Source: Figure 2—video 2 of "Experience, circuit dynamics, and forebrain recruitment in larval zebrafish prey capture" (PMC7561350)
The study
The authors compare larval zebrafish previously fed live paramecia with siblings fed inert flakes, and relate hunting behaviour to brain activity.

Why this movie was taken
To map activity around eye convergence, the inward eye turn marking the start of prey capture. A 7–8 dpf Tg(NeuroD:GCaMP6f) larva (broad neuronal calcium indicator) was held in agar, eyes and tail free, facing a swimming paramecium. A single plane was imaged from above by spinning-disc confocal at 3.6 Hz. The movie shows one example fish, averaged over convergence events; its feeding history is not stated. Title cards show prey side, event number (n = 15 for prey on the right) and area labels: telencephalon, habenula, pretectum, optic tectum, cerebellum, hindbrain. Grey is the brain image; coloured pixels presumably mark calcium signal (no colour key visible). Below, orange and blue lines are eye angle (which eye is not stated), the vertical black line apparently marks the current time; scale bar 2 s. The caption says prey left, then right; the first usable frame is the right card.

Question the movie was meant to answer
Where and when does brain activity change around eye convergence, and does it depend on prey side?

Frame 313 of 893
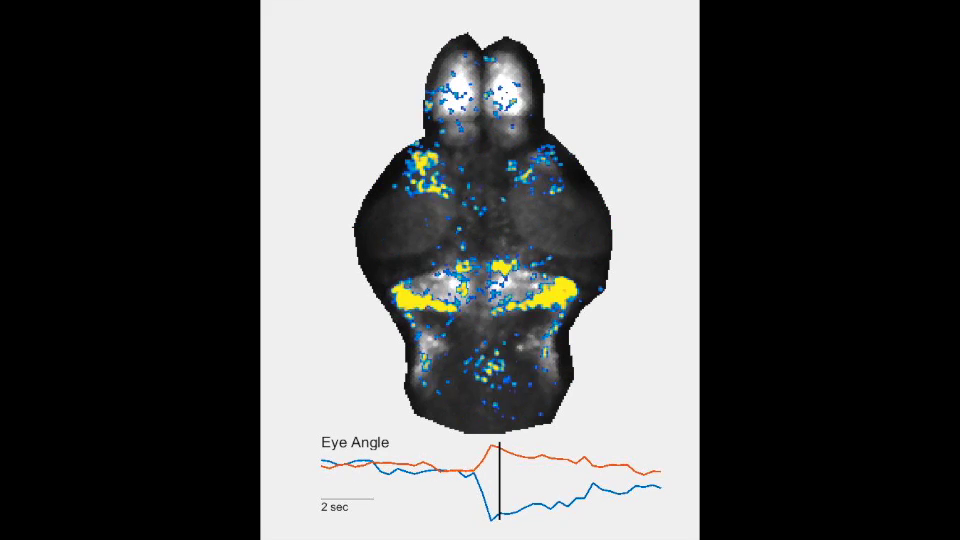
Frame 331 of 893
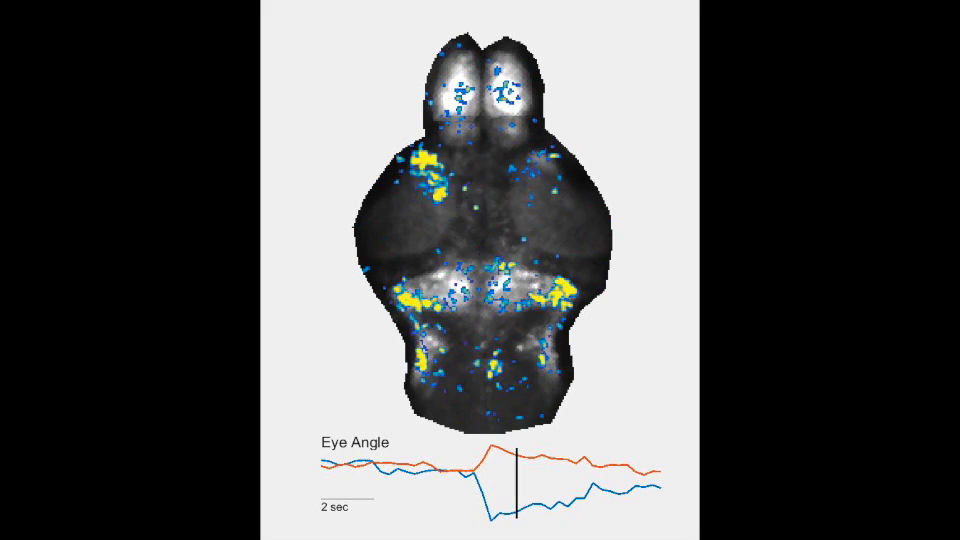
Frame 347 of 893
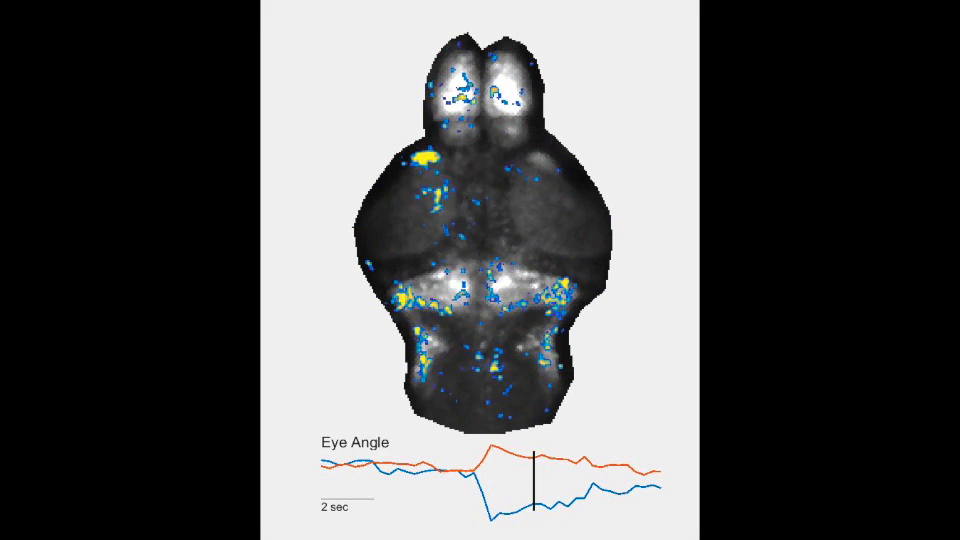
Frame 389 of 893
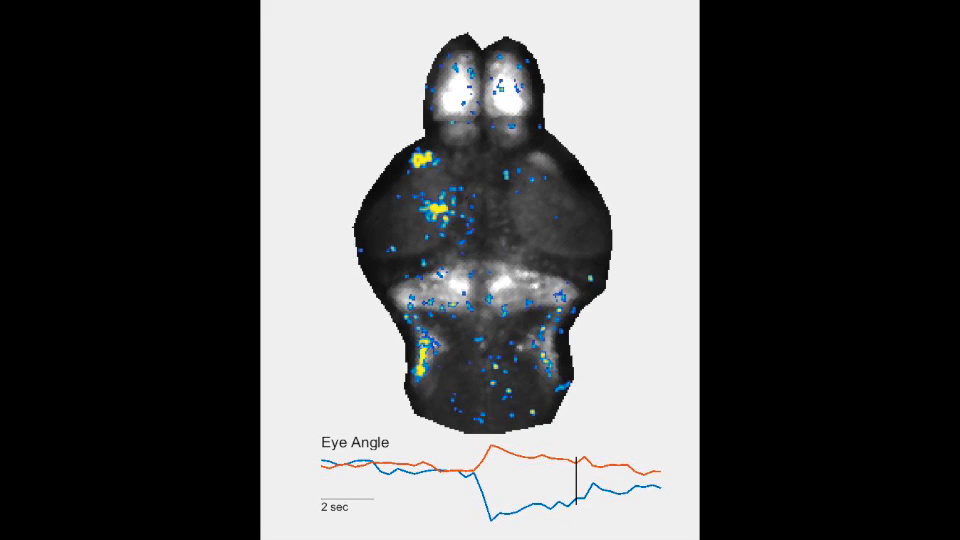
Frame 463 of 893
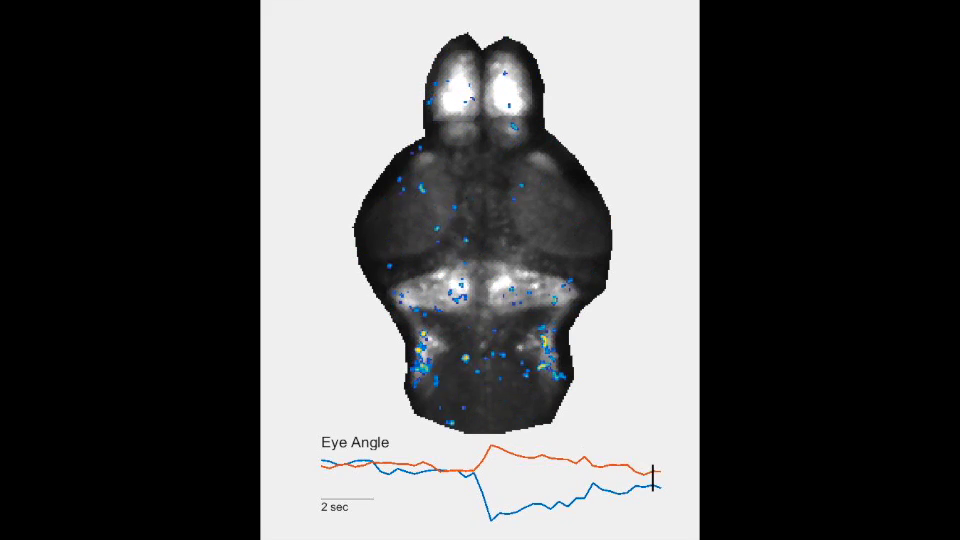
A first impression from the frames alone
Anterior visual site outlasts the caudomedial tectum on both prey sides and fires again without a matching eye movement. Seen: the left anterior patch stays compact from 347 through 407 while the caudomedial signal fades and changes position; the mirror-image right patch persists through 815, shrinks to a small spot at 829 and returns as a strong cluster at 863 while eye angle is steady. Known: the pretectum contains prey-responsive and hunting-initiation neurons. Inference: the renewed rise cannot be indicator decay, so this population receives intermittent new drive and may carry a prey-engagement or repeated-bout signal separate from eye posture. One or two of nine events could dominate the late burst.

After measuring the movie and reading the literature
Prey-area brain spot flares again, cause unknown
In one larval zebrafish, averaged over nine left-prey hunts, a small visual area opposite the prey lit up as the eyes turned in, faded, and lit up again about 4 seconds later while the eyes stayed turned in; the 15-hunt right-prey average showed no clear second flare, and whether the fish had seen the prey again is not shown.

What caused the second flare cannot be tested here: the movie shows neither prey position, tail movement nor single events.

When a larval zebrafish converges its eyes on a paramecium, visual areas opposite the prey become active together with the cerebellum. The first reader noticed that the most anterior visual patch stays active longest and, with prey on the left, flares again while the eyes hold still.

The flare is real in 1 of 2 averages, from one fish. With prey on the left (nine events), the right anterior patch peaks at 41, falls to 2.2 about 3 s after convergence, then reaches 20.8 at about 4.5 s. It lies on the original patch and exceeds all 574 similar boxes at that time, while tectum, cerebellum and opposite pretectum stay near zero. A rise cannot be indicator decay, so renewed drive in at least one event is supported. With prey on the right (15 events) there is no clear flare. The persistence claim is also half right: on the right-prey side the caudal-medial tectal patch rises again and fades no earlier than the pretectum. And the eyes, though steady, are still converged.

The likeliest account is an ordinary pretectal transient without new motor output. In the paper's single-trial movie, 10 of 25 pretectal bursts had little cerebellar signal; prey was mostly contralateral around onset for 9 of those 10, and for 17 of all 25. Prey position correlated with pretectal signal beyond a circular-shift null in 3 of 4 pretecta. The paper itself compares pretectum-only transients with convergence-linked ones, which last longer.

Some results go against a purely prey-driven account. Eight of 25 bursts began with prey mostly ipsilateral or mis-tracked. The paper finds pretectal events about as often without prey, although smaller, so a spontaneous event is possible. Contralateral pretectum is nearly silent in the matching pre-convergence window (<=1.1 and <=0.1), so a constant base rate does not by itself predict a visible flare. However, the same left-prey average contains an equally strong isolated patch in the tectum before convergence (18.2), which shows that averages this small can carry such patches.

An engagement signal is therefore not excluded. Pretectal neurons can drive and help maintain hunting and nucleus isthmi feeds back to AF7. But in 16 single-trial cerebellar events, later pretectal bursts were not clearly above base rate.

The flare itself was not found in the text read or figures opened; the kind of event is in Figure 6. I score it low. Single-trial rasters with prey angle would decide.

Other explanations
(a) Engagement or hunt-maintenance signal independent of renewed sight of prey: 12%. For: eyes still converged; contralateral pretectum quiet before convergence but not after. Against: present in 1 of 2 averages; bursts are not clearly commoner after cerebellar events (0.60 v 0.67; 0.67 v 0.54). Untested: removing prey.
(b) Nucleus isthmi feedback raising a visual response as the main cause: 5%. Such a projection to AF7 and model exist; untested here.
(c) Noise, motion or display artefact: 3%. For: thresholded, saturating average. Against: consecutive images, same place, top of 574 boxes.
A repeated bout is not supported: cerebellum <=1.3, and the paper saw cerebellar and hindbrain activity only with tail flick plus convergence; tail movement is not shown. Indicator decay alone is excluded by the rise from 2.2 to 20.8.

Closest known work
Nearest: PMC7561350 (source, opened): same assay and area; pretectal transients with and without convergence, longer with it. Left as new: only a second averaged transient while eyes remain converged, in one prey-side average of one fish, cause unknown. PMC4281881 (opened, passages): AF7 retinal axons respond to prey-like dots and live paramecia; axons rather than NeuroD cells. PMC6783268 (opened, passages): pretectal neurons recruited at hunting onset; stimulating one evokes sustained hunting and ablation reduces initiation and hunt duration; cell group not resolvable here. PMC6557330 (opened, passages): nucleus isthmi projects to AF7 and tectum, is active after hunting onset and sustains pursuit. PMC7550190, PMC4386024: abstracts only.

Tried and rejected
Noise: rejected by 574-box comparison. Indicator decay: rejected. Rebound on both sides: found in 1 of 2. Outlasting the caudal-medial tectal patch on both sides: 1 of 2. My earlier base-rate argument (3-4 events expected in the tail) is withdrawn as sufficient: the quiet pre-convergence window goes against it, and events are equally frequent without prey. Recurrence after cerebellar events: not clearly above base (16 events). Limits: automatic prey tracking, not hand-checked, with false fixes near the head; cerebellum stood in for motor output; burst threshold 15% and cerebellar cut-off 10% were my choices; circular-shift tests assume stationarity. Searches found no paper describing this recurrence.

